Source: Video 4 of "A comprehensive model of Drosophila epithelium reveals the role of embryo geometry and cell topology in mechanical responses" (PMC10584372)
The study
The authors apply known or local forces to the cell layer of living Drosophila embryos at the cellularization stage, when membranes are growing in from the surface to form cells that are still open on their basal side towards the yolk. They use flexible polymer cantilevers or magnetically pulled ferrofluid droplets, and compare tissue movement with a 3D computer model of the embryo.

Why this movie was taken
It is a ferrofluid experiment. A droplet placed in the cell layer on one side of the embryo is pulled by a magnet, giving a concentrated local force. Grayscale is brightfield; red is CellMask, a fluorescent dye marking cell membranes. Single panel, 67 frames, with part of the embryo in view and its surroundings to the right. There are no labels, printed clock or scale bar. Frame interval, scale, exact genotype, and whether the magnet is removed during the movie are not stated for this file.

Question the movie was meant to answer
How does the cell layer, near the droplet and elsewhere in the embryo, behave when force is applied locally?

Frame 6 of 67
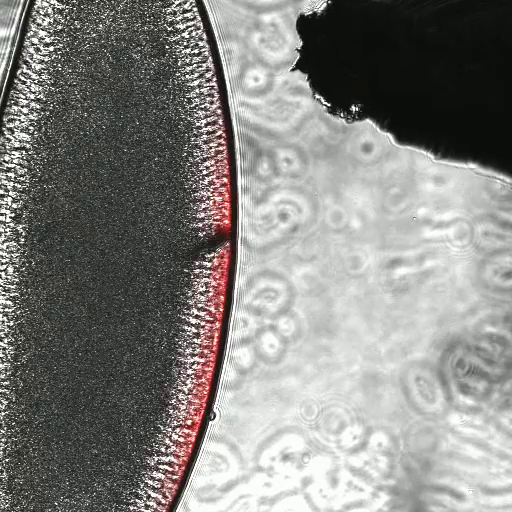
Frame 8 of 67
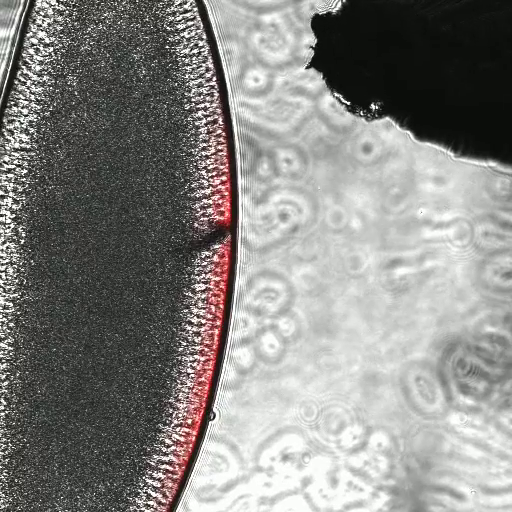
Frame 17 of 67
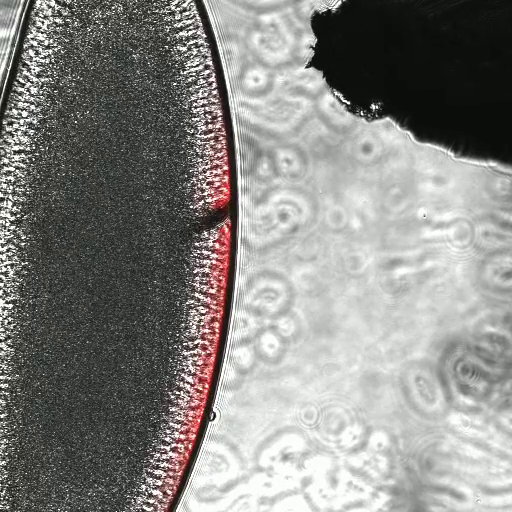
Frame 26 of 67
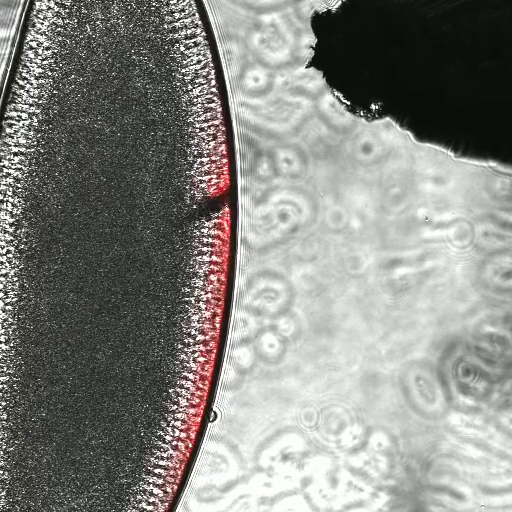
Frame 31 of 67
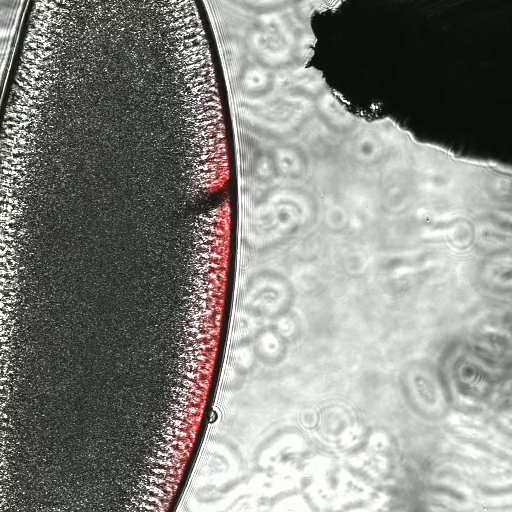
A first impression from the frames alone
Displacement falls in two steps: a steep drop beside the droplet, then a long shallow tail. From the notes' measurements, the droplet moves about 6.5 cell widths at peak load, cells a few widths away about 2.5, cells 10 widths ahead still about 2, and cells 20 widths behind nearly 1. Most of the drop therefore occurs within a few cells, after which the sheet moves almost as a raft, especially ahead. Established: a point force on an elastic sheet gives a steep near field and slow far decay, so this may be ordinary. Inference: the drop could also mark a softened, torn or yielded collar around the droplet, or the droplet sliding past cells. In that case the droplet's displacement would overstate how compliant the intact tissue is.

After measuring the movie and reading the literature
Tissue movement fades steeply, then gradually, from droplet
In one fly embryo whose cell layer was dragged by a magnetic droplet, about half of the movement was lost within roughly four or five cells and the rest faded smoothly over twenty or more, much as the paper's own needle-pulling profiles show, with an extra stretch just behind the droplet that its network model also draws.

Two tests are missing: neither whether the same cells touch the droplet throughout, nor a fit with the authors' own 3D model, could be run. Everything on the droplet comes from one pull in one embryo.

The magnet appears at frame 5 and is gone by frame 32; between them a dark droplet is dragged along the cell layer. I straightened the flank, followed brightfield texture in two depth bands, and tested the tracker on static frames and synthetic sheets. It is reliable beyond about 30-40 px (four or five cells) and weak beside the droplet.

Seen: movement falls fast near the droplet and slowly far away. By frame 31 the droplet has moved about seven cells; tissue four to five cells away about half as far; tissue 18 cells away about a fifth. The two-step description is too strong. Intermediate cells move more than stated, and the far tissue is not a raft, since displacement ahead falls five- to sixfold from 40 to 220 px.

Ahead, a single-stiffness sheet fitted only to distant tissue predicts the droplet's displacement within about five pixels, and near and far tissue recoil alike, 56-57% against 59-61%. No softened collar is needed there. But the match is not perfect: the basal tissue nearest the droplet moves less than this sheet predicts, an exponential fits the distant tissue slightly better, and the normalized profile ahead broadens early in loading, from 0.75 of its final height at frame 8.

Behind, the simple sheet fails. Tissue 15-20 px back moves only 20-29 px. Tissue starting 9-14 px behind the droplet's edge ends 42-46 px from it and comes back to 23-25 px; tissue ahead is crowded and largely re-expands. Labelled, textured tissue fills the wake throughout. Whether cells stretch there or slip round the droplet is untested. Permanent tearing is unlikely, though the incomplete return speaks for some lasting change.

The source paper covers most of this. Fig. 8b' appears to be this experiment as a kymograph. Fig. 2c and its supplement plot the same cusp-and-tail profile for cantilever pulls in four experiments. Fig. 6d'-d'' shows an elastic hexagonal network with a drawn-out wake, crowding ahead, and deformation that stays after unloading. Videos 1 and 2 also show graded decay and a dark band behind the cantilever. D'Angelo and colleagues fitted bead and tissue motion with one sheet. The 2017 paper that produced these data was not found. What remains new is a number for one droplet's profile and wake.

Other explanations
(a) Permanent tear or yielded collar, about 8%. For: the wake closes incompletely (46 to 25 px, 42 to 23 px; start 14 and 9), leaving 11-14 px. Against: textured tissue fills it at all times, no hole; crowded tissue ahead largely re-expands; the elastic hexagonal model also keeps residual deformation. 
(b) Slip, or tissue passing round the droplet out of plane, about 30%, may coexist with stretch. For: tissue starting 20 px ahead tracks into the droplet's shadow by frame 31 (spacing -6/-1 px) and back out; wake tracks converge on the trailing edge. Against: those tracks have the lowest scores. Single-plane brightfield cannot decide. 
(c) Tracking artefact: excluded beyond about 40 px; not fully excluded near the droplet, where the real images match worse than the synthetic ones, although the synthetic test did not create a deficit behind. 
(d) Embryo drift: excluded before loading (0-0.5 px); slow development during recoil was not separately measured.

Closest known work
PMC10584372 (opened): nearest. It has this experiment as a kymograph, the same profile shape measured for the cantilever, and a model wake; left over is only the numerical profile and wake for the droplet. PMC6509404, D'Angelo 2019 (opened in passages): 5 um bead in the same tissue, deformation fields and bead motion fitted with one 2D viscoelastic sheet with friction; differs in bead size, far smaller displacement (2-8 um), no wake in the passages read. Doubrovinski 2017, the cited origin of these data, was not found in three searches and not read; it may hold this profile. A search for local yielding round ferrofluid droplets found nothing closer.

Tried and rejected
Tests that could not be run: neighbour identity at the droplet (needs a membrane marker and 3D stack), and the authors' 3D model (K0/log sheets are stand-ins). Direct matching of frame 4 to 67, and most of 31 to 67, failed: best scores barely above second best; recoil and spacing therefore rest on accumulated tracks. Fixed-patch tracking lost cells beside the droplet. Red-channel texture was too blocky. Video 1 near-field tracking undershot (46 px at 5 px ahead while the cantilever read 71). My first statement that the profile keeps its shape through loading was too strong and is corrected.

